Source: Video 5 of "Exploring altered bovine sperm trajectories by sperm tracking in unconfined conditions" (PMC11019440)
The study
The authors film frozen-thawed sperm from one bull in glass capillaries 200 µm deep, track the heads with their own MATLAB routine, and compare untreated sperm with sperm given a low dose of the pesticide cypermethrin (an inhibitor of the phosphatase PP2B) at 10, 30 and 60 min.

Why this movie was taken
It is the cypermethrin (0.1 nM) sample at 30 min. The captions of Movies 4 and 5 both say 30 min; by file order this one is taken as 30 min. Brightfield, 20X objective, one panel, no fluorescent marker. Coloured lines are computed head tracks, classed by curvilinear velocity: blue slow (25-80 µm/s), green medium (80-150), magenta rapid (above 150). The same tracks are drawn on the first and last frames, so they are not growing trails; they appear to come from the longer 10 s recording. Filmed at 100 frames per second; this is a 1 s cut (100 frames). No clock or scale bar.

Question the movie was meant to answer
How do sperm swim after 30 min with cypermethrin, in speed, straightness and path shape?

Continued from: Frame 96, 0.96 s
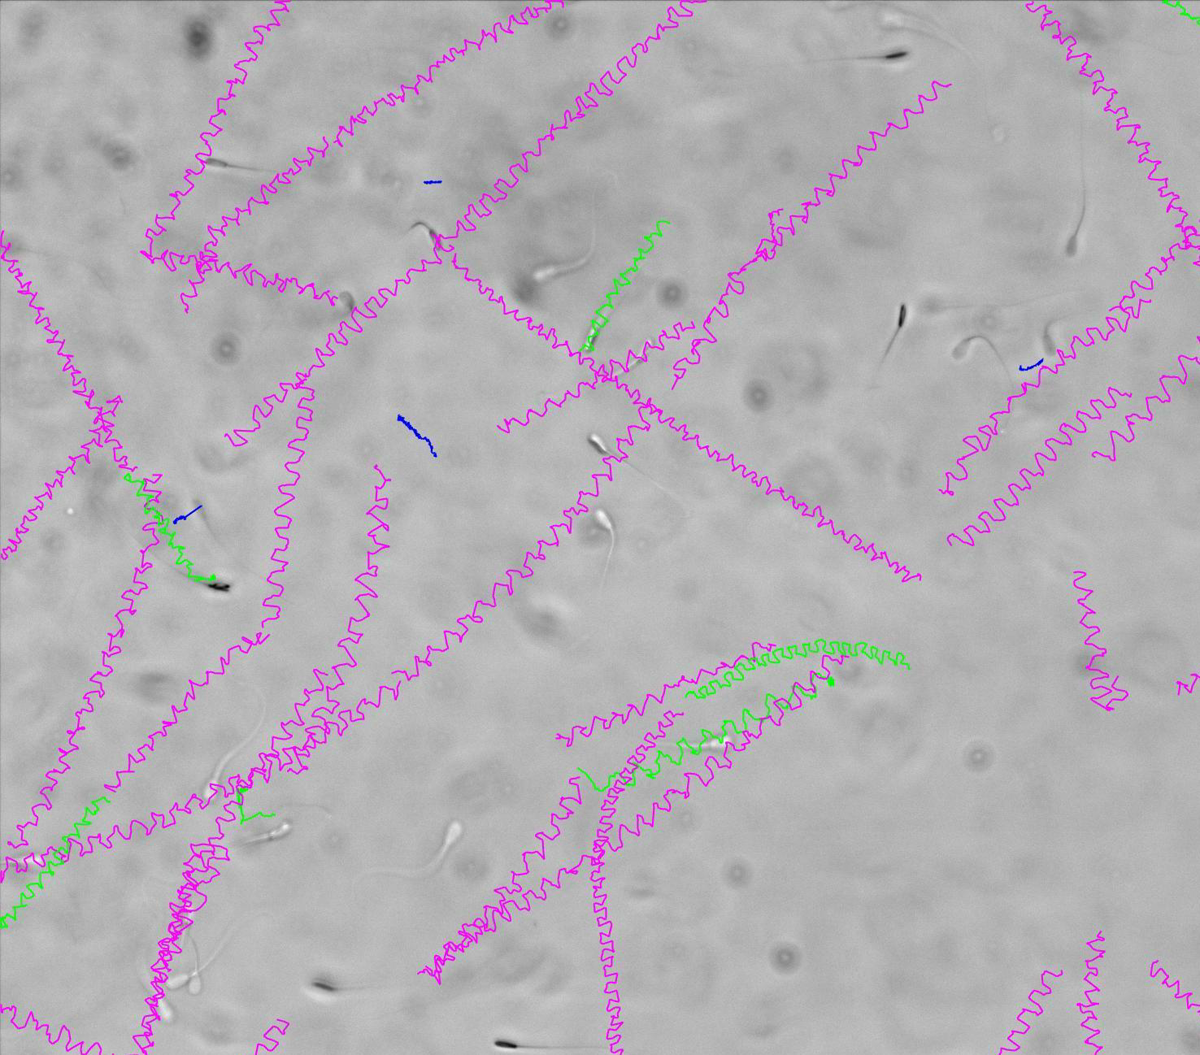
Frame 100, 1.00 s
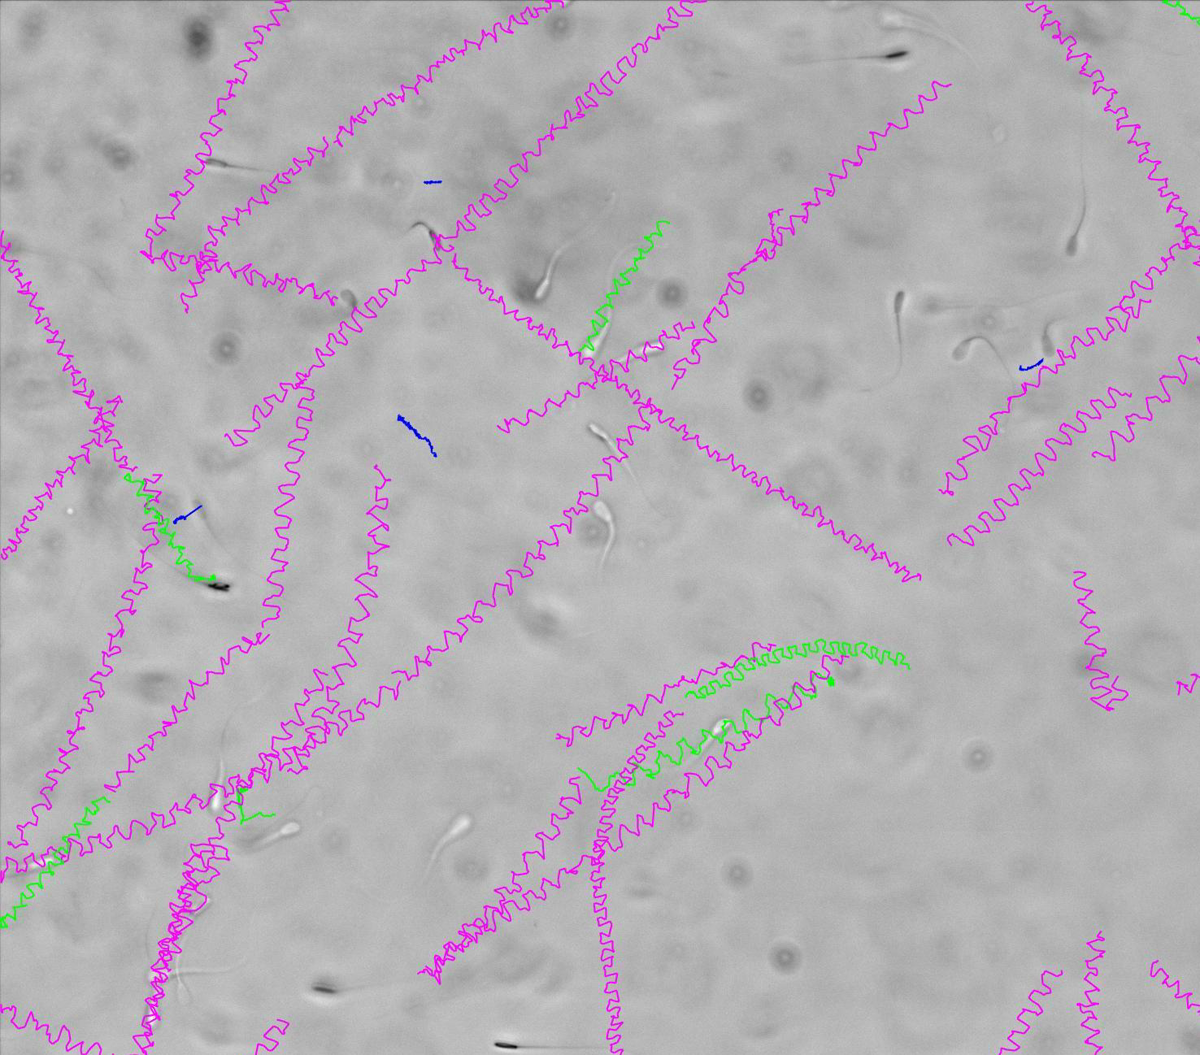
The flagella are still driving quick head swings with little net travel in so short a time. The sperm below the mid-field one tilts toward level by 0.98 s, its tail bent sharply just behind the head. By 1.00 s it is steeper again but still tilted to the same side, with the curve farther along the tail, probably a dynein-driven bend travelling toward the tip. Its head stays broad because this is only the far end of one swing; it has not yet crossed to the other side, where its edge-on views have come. One yaw cycle per roll therefore still fits this cell.

The mid-field sperm goes narrow, broad and narrow again within 40 ms, which would mean a roll of about 80 ms, while gaining at most half a head length. The uppermost sperm of the motile group swings from nearly level to steep, passing through a narrow, dark view near 0.98 s.

The two stationary sperm near the bottom remain dark and edge-on; other stationary cells are unchanged. The movie ends with vigorous but variable progressive swimming and no sign of a switch to hyperactivation.

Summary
These bull sperm swim by dynein-driven flagellar bending, and the sideways force of each bend swings the head, so part of each stroke becomes yaw. From 0.00 s, motile heads alternate between broad and narrow views while tails reverse their bends (clearest at 0.43-0.48 s), probably because cells roll. Followed over the whole second, seven swimmers show edge-on views about every 50-70 ms, so a full roll would take about 100-145 ms, with single turns sometimes faster; rocking can look similar. Their heads swing through about 7-12 yaw cycles per second, each cell at its own rate. Between 0.00 and 1.00 s, the mid-field sperm, the one below it and the uppermost of the group each moved about 6-8 head lengths. Assuming a 9 µm head, that is roughly 55-75 µm/s. Slow intervals such as 0.14 s reflect swing phase. Alternating yaw largely cancelled, keeping net courses steady. Two lower-left sperm met by 0.14 s, overlapped at 0.23 s and had separated heads by 0.32 s, which favours passing over adhesion. Other cells stayed in place, perhaps damaged by freezing, but at least three of them still turned or slowly bent.

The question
Partly answered, with a serious caveat: these same frames are also issued as Movie 2, captioned as untreated sperm at 30 min. The treatment of these cells is therefore uncertain. The motile sperm swim progressively, at moderate net speed, along fairly straight or gently curved, zigzag paths, with head paths roughly twice as long as net travel. The 0.00, 0.23, 0.58, 0.73 and 1.00 s frames show steady advance with changing head orientation. The track overlay puts most tracked cells in the rapid class (above 150 µm/s), but several of the swimmers I followed carry no track, and two that do are classed as medium. Longer path shapes rest on the overlay, not this second of swimming. I saw no clear hyperactivation. Movie 4, the other film captioned as cypermethrin at 30 min, shows a far more crowded field with some circling tracks and clumped cells, but its different cell density prevents a fair comparison. This movie cannot reveal whether cypermethrin changed speed, straightness or path shape, or inhibited PP2B.

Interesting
1. Two sperm near the bottom barely move, yet their heads turn between pale and sharply dark (one at 0.50-0.62 s, both from about 0.93 s), far more slowly than the swimmers roll. A third, on the right, slowly bends its flagellum to one side by 0.21 s and to the other by 0.85 s. They may be weakly active and held to the glass; I am moderately confident of activity, less so of attachment. Refocusing onto the glass or using anti-stick coating, with viability dyes, would test this.

2. Yaw and roll appear coupled, but not equally in all cells. Four of seven followed swimmers show two edge-on views per yaw cycle and the mid-field one nearly so, whereas the uppermost and left-hand ones show fewer. This could reflect variable three-dimensional beating; confidence is moderate because rocking and depth confuse the view. Other work describes frequent but irregular rolling in bovine sperm (PMC8387022) and turns that alternate in direction in mouse sperm (PMC6023239). High-speed 3D holographic tracking, with and without cypermethrin, would separate these.

3. Three stationary sperm keep sharply bent tails from 0.00 to 1.00 s. Cold shock, osmotic stress or a developmental defect could explain this; a midpiece effect of PP2B inhibition is only a guess, made weaker by the doubt over treatment. I am confident of the fixed shape, not its cause. Counting hooked tails in fresh, thawed and treated samples, with membrane staining, would help.

